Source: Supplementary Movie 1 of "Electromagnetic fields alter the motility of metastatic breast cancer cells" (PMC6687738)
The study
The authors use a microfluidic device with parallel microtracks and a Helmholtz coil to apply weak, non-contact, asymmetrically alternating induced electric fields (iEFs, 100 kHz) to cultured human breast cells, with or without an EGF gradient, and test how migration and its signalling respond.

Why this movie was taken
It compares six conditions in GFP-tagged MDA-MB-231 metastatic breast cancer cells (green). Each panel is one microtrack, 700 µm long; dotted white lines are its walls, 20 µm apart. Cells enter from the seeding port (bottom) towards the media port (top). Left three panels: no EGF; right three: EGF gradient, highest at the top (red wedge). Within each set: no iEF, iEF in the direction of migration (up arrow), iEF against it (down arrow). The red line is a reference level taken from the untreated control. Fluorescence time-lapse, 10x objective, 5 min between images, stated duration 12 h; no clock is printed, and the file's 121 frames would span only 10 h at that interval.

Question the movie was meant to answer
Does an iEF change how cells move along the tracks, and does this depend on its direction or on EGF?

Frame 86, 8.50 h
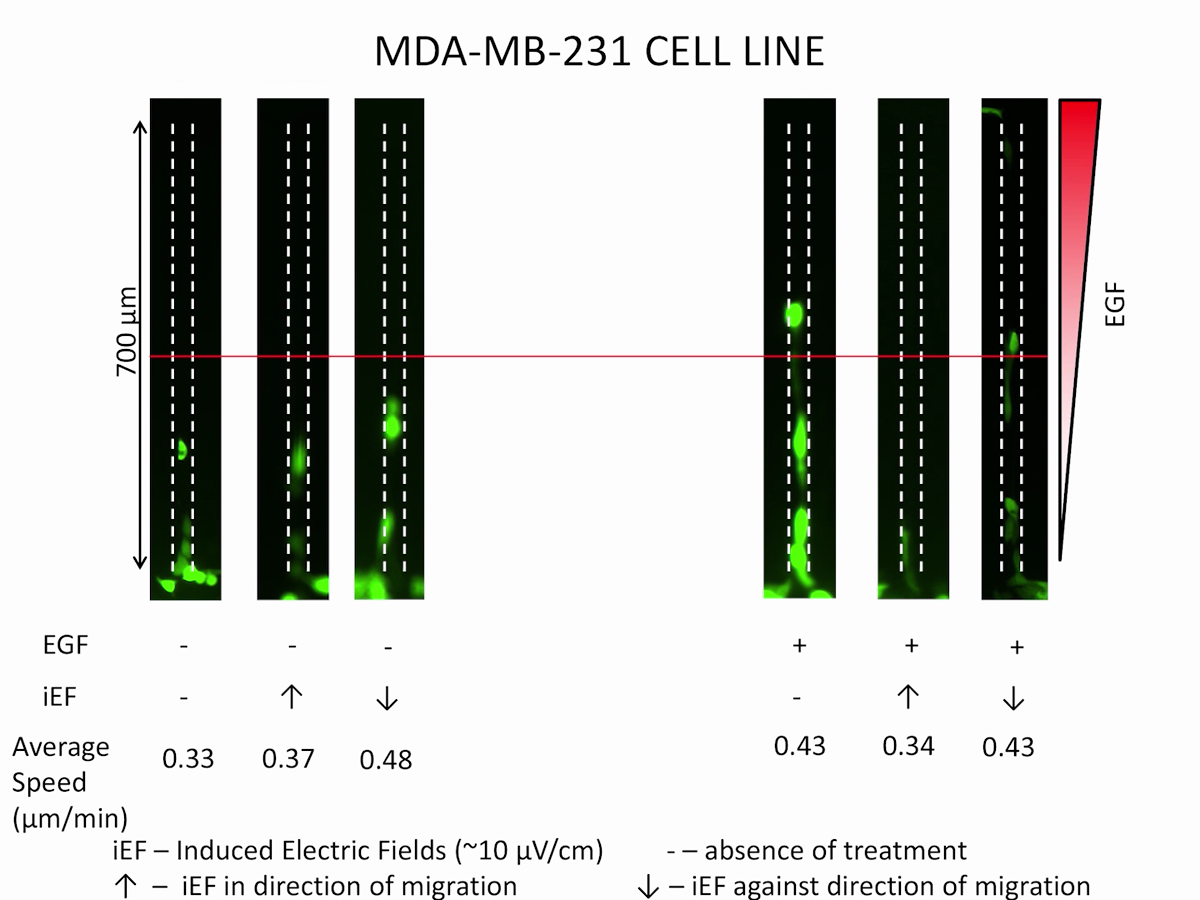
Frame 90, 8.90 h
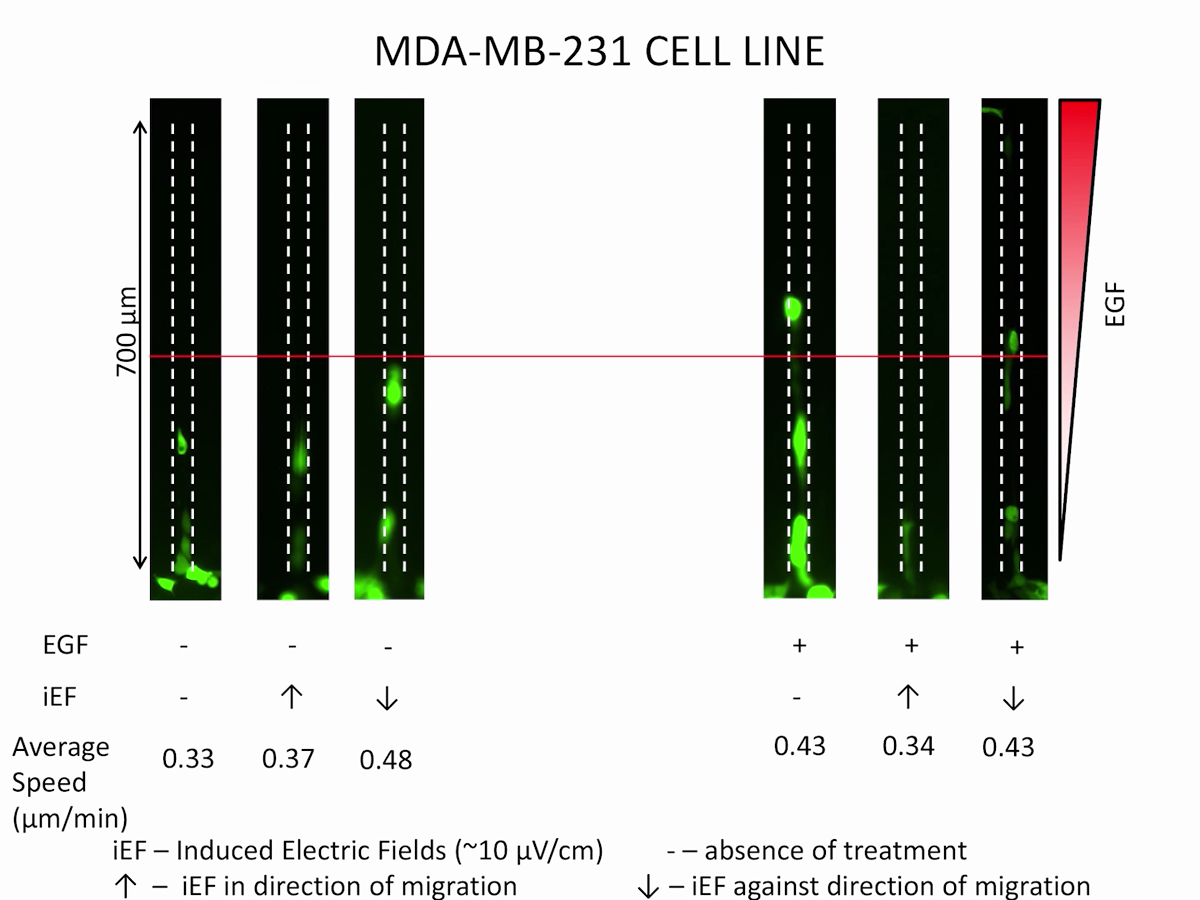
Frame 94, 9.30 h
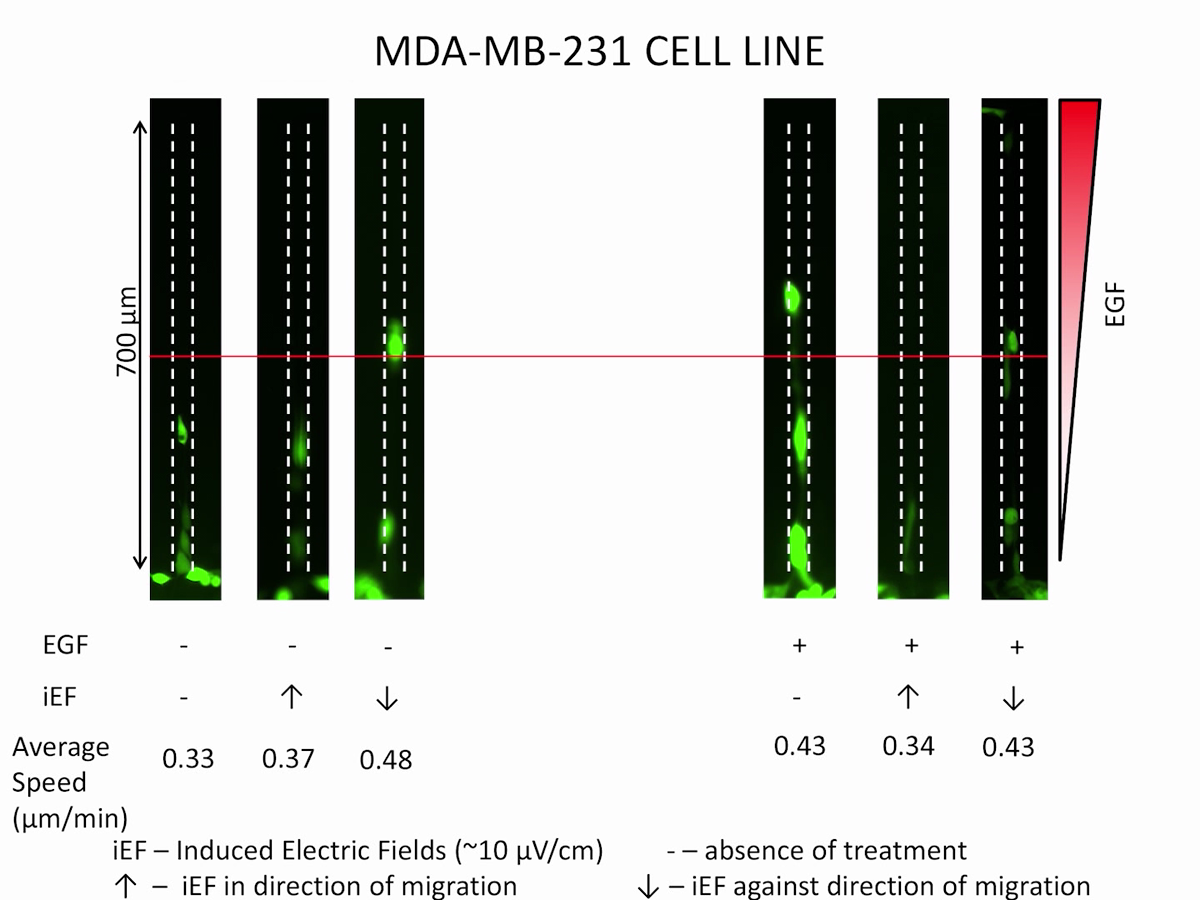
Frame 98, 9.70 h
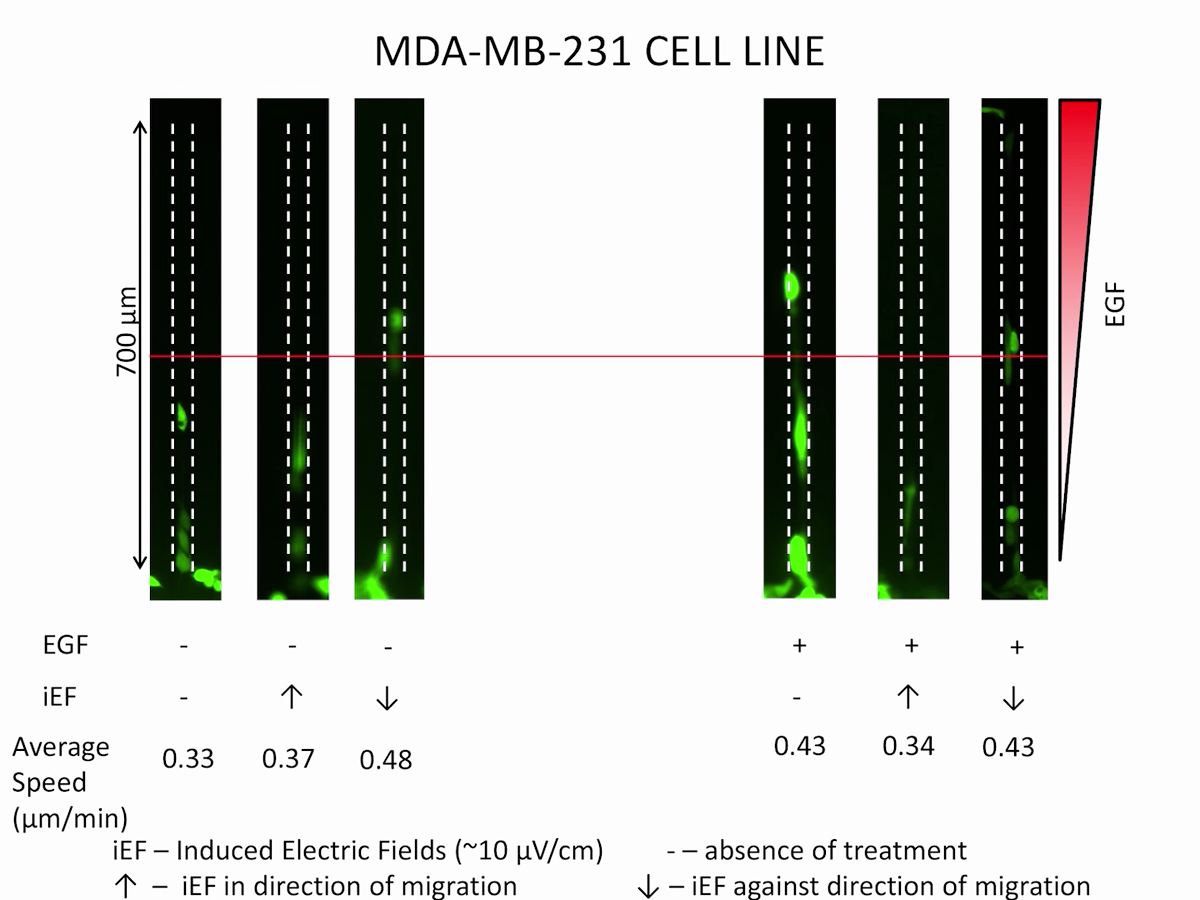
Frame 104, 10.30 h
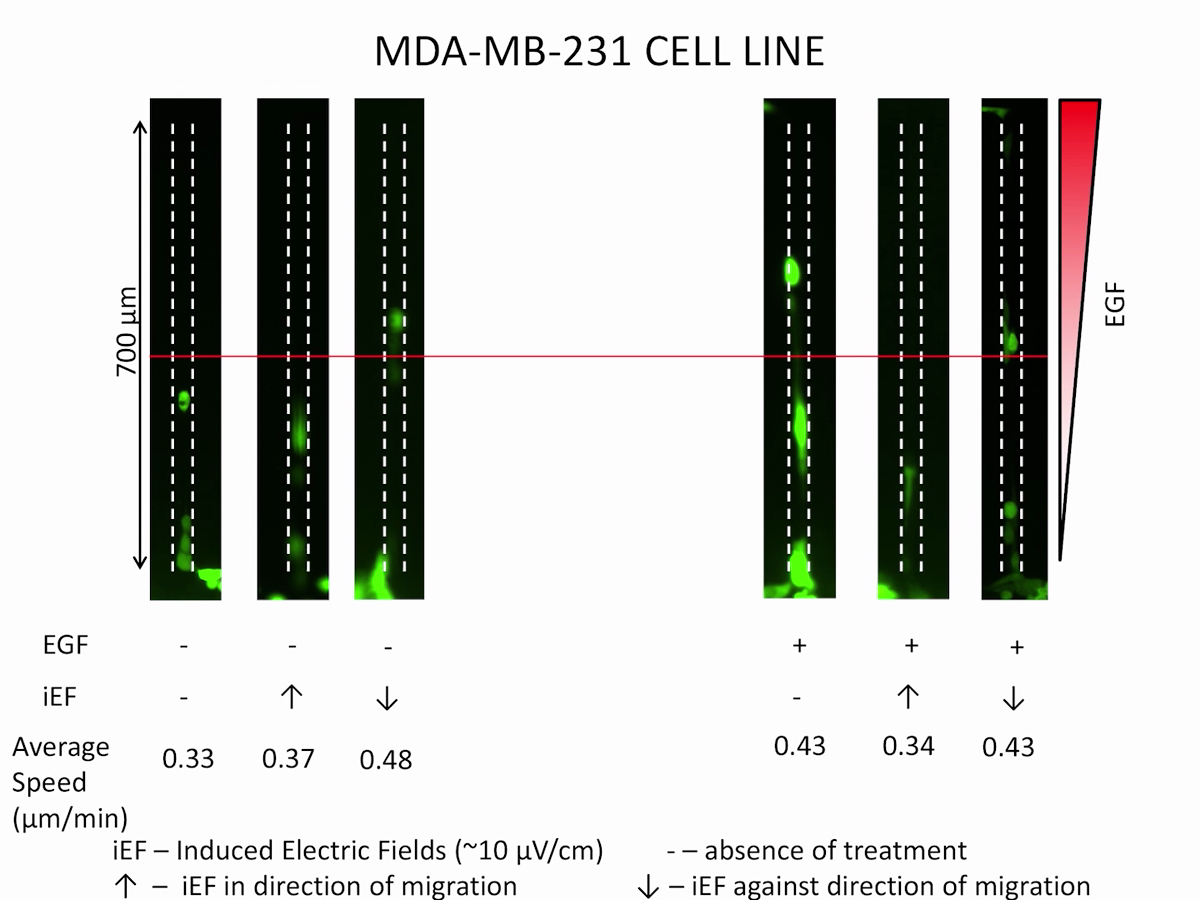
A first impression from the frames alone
A fast-moving cell apparently lyses within one imaging interval, releasing GFP along the track. Seen: the compact bright body present at 9.30 h is replaced by 9.60 h by a dim column that then fades, while the lobe ahead keeps its signal. Notes made from denser frames place the loss within one 5-6 min interval, with spread in both directions. Established: soluble GFP escapes and diffuses when a membrane opens. Inference: abrupt lysis directly after the fastest movement in the film suggests a mechanical or metabolic failure linked to the run. The background does not mention death, and a speed average that includes a cell about to die could mislead.

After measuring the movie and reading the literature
A fast cancer cell bursts mid-run
In one of six channels, a breast cancer cell moving several times faster than average abruptly spills its green protein and stops for good, and the protein spreads as if the cell membrane had opened less than about a minute before the picture was taken.

Two limits first. No death dye or membrane label exists, so rupture is inferred. And this is one cell, so no cause can be tested.

The first reader was right about what happened. In one of six tracks (no EGF, opposing field), a very bright cell leaves the strand at the port and moves up the channel. In its last hour it covers about 160 µm, roughly 2.7 µm/min against the printed group average of 0.48, without slowing. Between frames 94 and 95 the saturated body vanishes, and a faint column appears above and below, held between the walls.

The column behaves like released protein. At frame 95 it is a Gaussian of sigma about 104 µm centred where the body was. Green in the track is not reduced at that frame; it falls afterwards. With the diffusion coefficient left free, four frames fit 110 µm2/s and an opening about 40 s before the picture, close to the 90 I had assumed for GFP; with 90 the predicted tail is too slow. The fit is best if every fifth frame interval is double, as steps in panels 1, 2 and 4 suggest, though panels 5 and 6 hardly show it. This also turns 10 h into the stated 12 h. Focus loss, bleaching and exposure changes do not fit.

A front lobe keeps its brightness and does not move again: a sealed fragment or a second, dimmer cell. The cell behind begins to retreat a frame before the spill, so the spill did not cause it.

I put lysis at about 0.93. That the run caused it is a guess. The one leader above 2 µm/min burst and four slower leaders did not, which one event cannot turn into a link. A further plume, at frame 37 in the EGF, parallel-field track, enters from the top port with no visible source. If it was also a lysis, bursts are not confined to the opposing field.

The paper does not report the event. It says no cell death is observed in these fields; the captions list no viability assay, and the stated exclusions concern dividing and barely moving cells. Figures 2, 3, 7 and 8 plot mean speed and persistence. Whether this cell was counted is unknown. The nearest paper opened finds occasional MDA-MB-231 death in much tighter channels, and abrupt membrane rupture is well known. What remains is a well-timed single example, useful mainly as a caution about the no-death statement.

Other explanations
1. Cell left focus or changed track: about 0.01. It would not leave a two-sided column decaying like diffusion; strips outside the track rise by under 0.5 (right) or not at all (left).
2. Display, splice or exposure artefact: about 0.01. Background outside the track stays 15 and the remnant keeps its brightness.
3. Photobleaching: under 0.01. Loss is one-step while the adjoining lobe keeps its peak.
4. Transient leak with survival: about 0.04. The front stays still and GFP does not recover for the remaining 160 min.
5. Cause: lysis unrelated to speed (phototoxicity, stress, spontaneous) is the default; it cannot be separated from run-induced rupture with one event.
6. One cell or two: the front lobe could be a dimmer cell or sealed fragment. For: dim round objects lie ahead from frame 1 and the lobe keeps its GFP through the burst. Against: it brightens from about 61-77 (frames 4-16) to 202 (frame 52), as a connected lobe might. About even; lysis of the bright body stands either way.
7. Follower retreat caused by the spill: unlikely. Its top edge moves from 510 to 514 at frame 94, one frame before release.

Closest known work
All were opened by keyword passages, not read whole. Nearest: PMC10427377: MDA-MB-231, HT-1080 and fibroblasts in microchannels; same: this cell line, channels, some deaths; differs: 30 µm2 channels against 20 x 20 µm, days, apoptosis through nuclear rupture; MDA-MB-231 viability about 90% or more. 
PMC6294780: abrupt plasma-membrane rupture in single cells; differs: macrophage pyroptosis, Sytox Green, not migration.
PMC10987646: NINJ1-dependent rupture releases cytosolic proteins in ferroptosis; differs: trigger and cells.
PMC11806051: MDA-MB-231 in channels under direct-current fields; no passage on death or rupture returned.
PMC12410839: 'ruptures' are cells detaching from strands, up to about 50 µm/h; bears on the run, not on lysis; death is left out of the model.
Left as new: only that one such rupture is seen at full speed, with its timing.

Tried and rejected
- Burst unique to panel 3: a scan of all six tracks found panel 5 frame 37, +3.95 against a MAD of 0.11. The plume is confined to the track, strongest at the top, spreads sideways in the media port and is nearly gone a frame later. Soluble fluorophore entering from the top fits; a second lysis out of view is possible, not shown. The same scan used only rows 110-230, so small plumes near the port would be missed; the wider row-count scan also flagged only panels 3 and 5 clearly, while panel 4 is noisy from its moving cells.
- Follower retreat as a response: starts a frame earlier.
- Uniform frame interval: fits worse.
- Panel 6 speed of 3.05 µm/min: a threshold jump between objects, not a cell.
- Gaussian fits at frames 97-98: meaningless (r2 about 0.05), not used.
- Whether this cell entered the printed 0.48 µm/min: cannot be tested.

